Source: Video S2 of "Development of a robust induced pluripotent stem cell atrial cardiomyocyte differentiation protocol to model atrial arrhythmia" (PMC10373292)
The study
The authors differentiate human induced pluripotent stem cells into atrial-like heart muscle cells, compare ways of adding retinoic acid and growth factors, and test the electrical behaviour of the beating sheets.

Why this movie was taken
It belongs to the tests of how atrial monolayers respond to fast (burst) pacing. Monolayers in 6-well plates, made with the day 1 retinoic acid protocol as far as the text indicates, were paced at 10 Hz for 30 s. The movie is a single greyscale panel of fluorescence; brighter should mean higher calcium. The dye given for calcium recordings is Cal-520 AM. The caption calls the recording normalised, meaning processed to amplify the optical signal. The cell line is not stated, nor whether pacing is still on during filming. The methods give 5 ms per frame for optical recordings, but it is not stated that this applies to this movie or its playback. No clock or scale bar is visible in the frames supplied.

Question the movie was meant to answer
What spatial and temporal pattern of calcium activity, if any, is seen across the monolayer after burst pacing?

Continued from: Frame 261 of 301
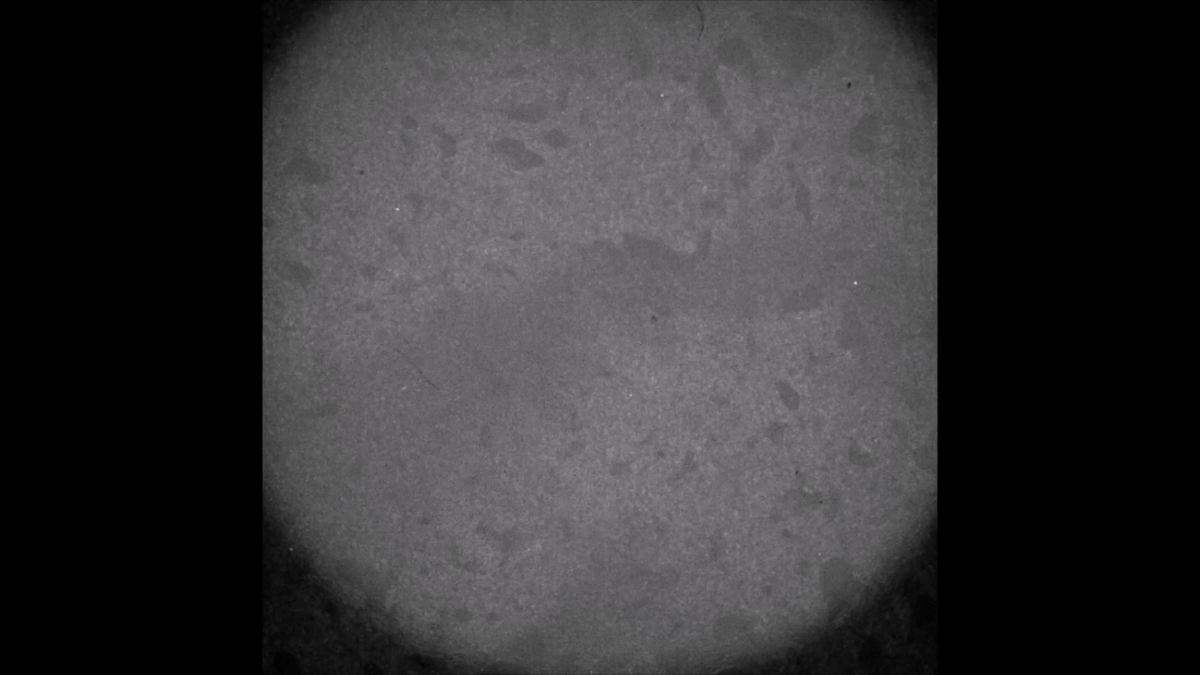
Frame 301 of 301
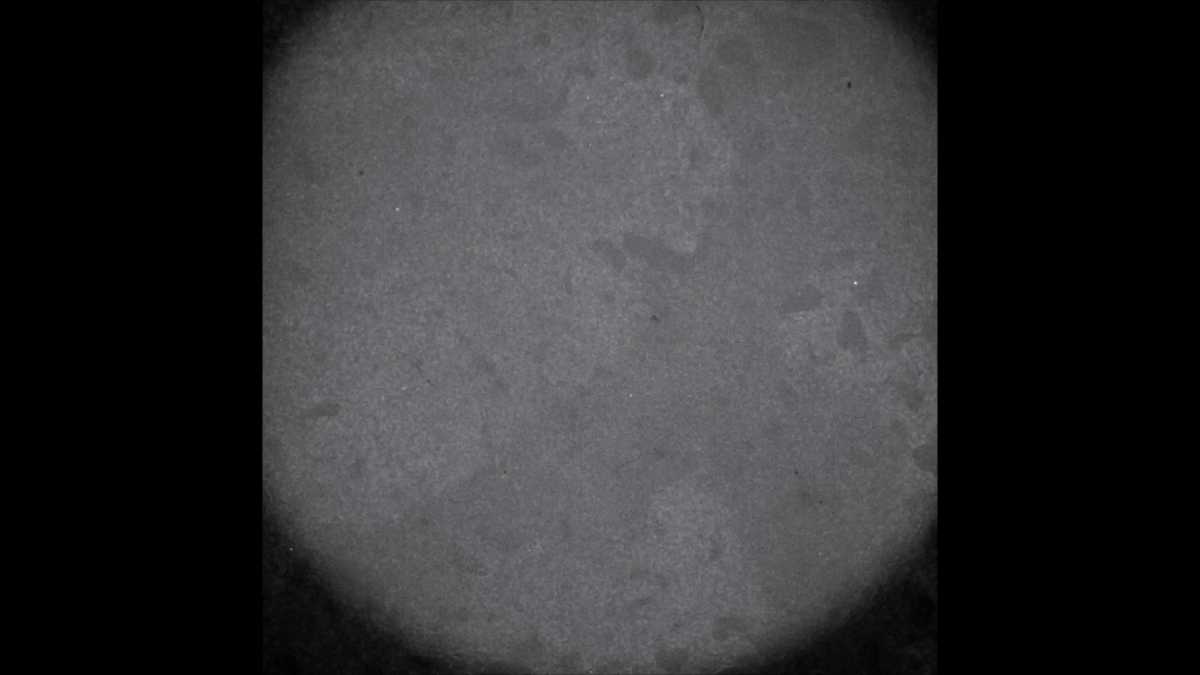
The sheet is still sustaining an organised, circulating activity as the movie ends, after 33 passes of nine frames on the left and about 28 in the lower sheet. After another break in the upper centre near frame 267, the left-hand wave again spreads inward past the elongated patch and climbs through the upper centre toward the top, much as in the opening frames. It turns around a point in the upper left-centre, a local re-entrant path. It is probably not the source of the upper-left activity, however. That activity starts at the upper-left margin before the climbing limb arrives, and it kept the same nine-frame timing in earlier cycles when no such limb existed. Its driver therefore probably lies outside the view.

Below, the older tail again slides along the lower margin and turns upward. Compared with nine frames earlier, the left and upper fronts are back in place while this tail lags, showing directly that the lower tissue runs more slowly. Cells just below the patch, by contrast, now fire about every nine frames, so the fast waves are probably reaching further into the interior than before. The movie ends without spontaneous termination, but it cannot establish whether pacing had stopped.

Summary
A confluent sheet of human iPSC-derived atrial-like cardiomyocytes conducts as one tissue but splits into two rhythms. Depolarisation probably passes through gap junctions, each cell releases calcium, and SERCA and sodium-calcium exchange clear it before the next pass. Waves enter along the top and descend both sides with great regularity: left-hand cells fire every 9.0 frames, varying by less than 0.1 frame, for 33 passes. The centre and lower sheet keep up at first, then average ten to eleven frames and complete only 27 to 29 activations, so about one wave in six fails to reach them.

Several of these failures happen at the elongated dim patch. Descending fronts break there, notably near frames 79, 124 and 169, and later among islands in the upper centre near frames 195 and 267. Each break leaves two free wave ends turning in opposite senses. The ends last several cycles, drift mostly downward, and are lost at the margin or by meeting an opposite partner. Calcium signal on the left hardly declines, and activity does not stop by frame 301. Frame timing is uncertain, so I give no rate.

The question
The movie answers this largely. It shows organised calcium waves recurring across the monolayer, with several re-entrant turning points that move and are replaced, including figure-of-eight arrangements around frames 164 and 206. The authors' phase map in Video S4, captioned a complex multi-rotor arrhythmia induced by tachypacing, matches this activity and continues it past the end of this movie. By contrast, the sheet in their Video S1 has two nearly fixed rotors and one uniform period of about 10.9 frames.

What drives the fast upper waves is not visible. A circuit outside the view, a focus or continued stimulation would all fit such a regular rhythm. The interior is not captured one to one, so it is not simply paced. Without an unpaced control or stimulus record, this movie cannot show that bursts caused the activity.

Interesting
1. Fast waves seem to displace slower circuits. In models, wave trains with a shorter period than a spiral can make it drift to the tissue boundary (PMC7691998). The downward drift of turning points away from the fast upper region fits that, but differences in the tissue could also cause drift. I am confident of the two rates and the drift, less of the cause. Mapping the whole well to find the fast driver, then silencing it locally, would test it.

2. The islands appear to break waves more than anchor them. They brighten about a quarter as much as their neighbours, and new wave ends repeatedly appear at the elongated patch and then leave it. In simulations, fibroblast clumps create re-entry mainly under fast pacing (PMC5681702). I am confident of the weak response and the location of the breaks, not of what the islands contain. Staining the same sheet for troponin T, vimentin and connexins would identify them; making obstacles of known size would test them.

3. Conduction through the lower sheet reverses. Until about frame 75 the kymograph bands start first in interior cells; from about frame 86 they start first near the margin, because a wave tail now enters along the lower edge. At the near-margin end of that line, intervals lengthen from about nine frames to ten or eleven, with gaps of 13 to 14 near frames 190, 243 and 288. I am confident of the reversal. The moving turning points probably cause it; simultaneous voltage and calcium mapping would show whether waves fail electrically or only in calcium release.

